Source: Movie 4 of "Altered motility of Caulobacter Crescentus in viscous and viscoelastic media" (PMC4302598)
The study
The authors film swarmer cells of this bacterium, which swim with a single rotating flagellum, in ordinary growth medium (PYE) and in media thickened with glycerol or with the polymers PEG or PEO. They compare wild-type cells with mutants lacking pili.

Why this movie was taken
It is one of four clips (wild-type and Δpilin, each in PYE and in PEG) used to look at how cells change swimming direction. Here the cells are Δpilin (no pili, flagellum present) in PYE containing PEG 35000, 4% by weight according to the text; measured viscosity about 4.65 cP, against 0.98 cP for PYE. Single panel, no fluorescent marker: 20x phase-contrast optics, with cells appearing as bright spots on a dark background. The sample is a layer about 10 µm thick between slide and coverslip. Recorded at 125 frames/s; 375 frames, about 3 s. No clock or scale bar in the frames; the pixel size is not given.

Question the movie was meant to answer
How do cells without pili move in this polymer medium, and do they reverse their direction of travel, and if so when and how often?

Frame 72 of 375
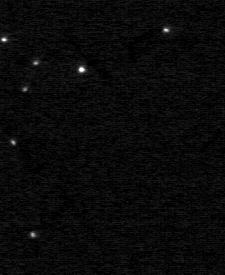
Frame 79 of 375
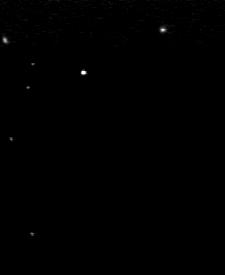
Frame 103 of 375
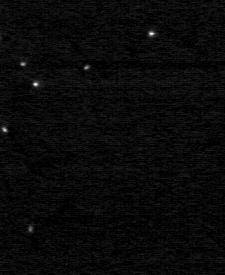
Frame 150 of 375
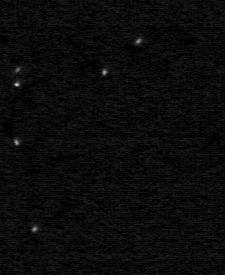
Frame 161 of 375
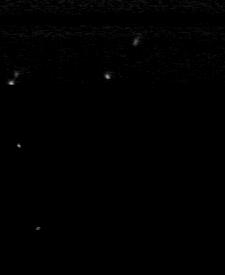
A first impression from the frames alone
A cell swims in along a curve but, after reversing, leaves along a nearly straight path instead of retracing the curve. Seen: from about frame 55 to 103 this cell arcs through roughly 90° or more (up, up-right, right). After the reversal near frame 104 it overlaps that path for only about 0.15 s. It then runs almost straight left and bends slightly upward, so the two paths are more than a cell image apart by about frame 140. The notes call this a close retrace, which holds only near the turning point. Known: in Stokes flow, a rigid swimmer that simply reversed flagellar rotation at the same height above a wall should run its curve backward. Inference: something besides rotation sense changed, such as distance or tilt to the glass, hook or filament shape, or the polymer around the filament. Curvature might therefore help identify the swimming mode when the flagellum is unseen.

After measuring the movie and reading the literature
Reversing bacterium does not retrace its bent path
A swimming Caulobacter cell backs along its own path for about a sixth of a second and then leaves it, as 8 of 12 reversals measured in these four films do, most simply because swimming cells wander and bend their paths in ways that a motor reversal does not undo.

What cannot be tested comes first: neither cell height nor the flagellum is visible, so no cause is shown, only paths.

The question was whether a pilus-less Caulobacter cell in PEG swims in along a curve and leaves, after reversing, along a different, nearly straight path. It does. It reverses by about 170° at frames 103-104, stays on its old path for about 0.16 s, and is more than a spot width away by frames 136-140. Drift is too small, and the neighbour is met only later.

The word 'arc' misleads. About 84° of the turn happens in 0.14 s near frame 57; the last quarter second before reversal is almost straight. The cell retraces the straight stretch, then does not repeat the corner. Such corners occur in 6 of 19 runs in this movie.

Nor is the departure unusual. Eight of 12 near-180° reversals in the four movies leave their path by more than 5 px within 0.47 s, including the one measured in each other movie; four retrace. Of nine with clean windows, four have the opposite signed turn that retracing needs, no better than shuffled pairs. With the heading spread measured in these runs, the gap is at the edge of what independent wandering gives. That is my preferred reading.

Three results cut against simpler stories. The cell brightens on its way in, hinting at depth or tilt, but other cells vary as much, and over 10 reversals brightness change does not track mismatch. Curvature does not label the mode: with flicks inferred from turn angle, the backward leg is straighter in two cells and more curved in a third. And polymer is not needed, since both PYE cells depart too, yet it is not excluded: per distance travelled, all seven testable PEG reversals depart sooner than both PYE ones. Slower swimming may explain that; no matched glycerol movie exists.

The source paper plots this track in Fig 6 without marking or discussing it, and mentions 'subtle differences' between forward and backward trajectories. Figs 5 and 7 and the supplement add speed, switch intervals and viscosity. A Caulobacter paper contrasts rosettes, which almost retrace, with solitary run-reverse-flick swarmers, and curvature differences between legs near walls are reported for other single-flagellum species. The observation stands for this cell; the proposed use of curvature is not supported by this small sample; the result is ordinary.

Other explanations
1. Depth or tilt change on the way in (about 12% as main cause). For: brightness rise here. Against: no link over 10 reversals; the Δpilin PYE cell mismatches by 123° with no brightness change.

2. Forward and backward modes curve differently near a wall (about 8%). If about 90° turns are read as flicks (an inference), the backward leg is straighter in WT PYE (-54° in, +5° out) and in this cell, but more curved in Δpilin PYE (+2° in, +121° out). 2 against 1, no consistent rule; height unknown.

3. Polymer or viscosity (about 7%). Not required: both PYE cells also leave their paths. Not excluded: all 7 PEG reversals long enough to test have larger gaps at 15 px of travel (2.2-10.6 px) than both PYE reversals (0.9, 1.2). PEG cells swim about 2.5-3 times slower, so they have longer to wander per pixel, which may be the whole reason. PEG events include repeats from one cell.

4. Thermal rotation alone at lower assumed rates of 0.03-0.1 rad²/s (about 2%): 95% gap 6.3-11.0 px at 59 frames against 14.4.

5. Drift or identity swap (about 1%). Stuck cells in WT PEG move about 0.035 px/frame (inferred), or about 2.4 px over the 69-frame lag; three retracing cells bound sideways shift to about 2.6 px, against 10.9 by 8.8 px here.

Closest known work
PMC7568532 (opened), nearest: C. crescentus rosettes almost retrace their path on motor switching, stated as distinct from run-reverse-flick of solitary swarmers. Same organism; that contrast rests on turning angle, and the passages read do not compare the two legs' curvature in single cells.
PMC8478464 (opened): V. cholerae; backward segments typically show more curvature near surfaces than forward ones, citing earlier work. Same kind of leg asymmetry; other species, 3D tracking, large numbers.
PMC5155295 (opened): P. aeruginosa near surfaces; says forward/backward differences were first seen in V. alginolyticus and later in a range of monotrichous species.
PMC1305512 (Magariyama 2005; not available): title only, from a check.
PMC4302598 (source, opened).
Left as new: only the leg-by-leg measurement of a few Caulobacter reversals, too few to establish a rule.

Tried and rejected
Repeated frames; identity swap; drift; thermal rotation; curvature as a mode label; signed-turn reversal; brightness as a general depth explanation (came out negative); polymer as a necessary cause (an added effect is left open). A check's turn windows overlapped neighbouring turns, so a check (clipped) is used for turns; main cell 5 at frame 124 was dropped from the 12-event count for that reason. Positive control: the gap measure finds close retracing in main cell 0 (222), cell 1 (312), cell 4 (105) and cell 7 (246).

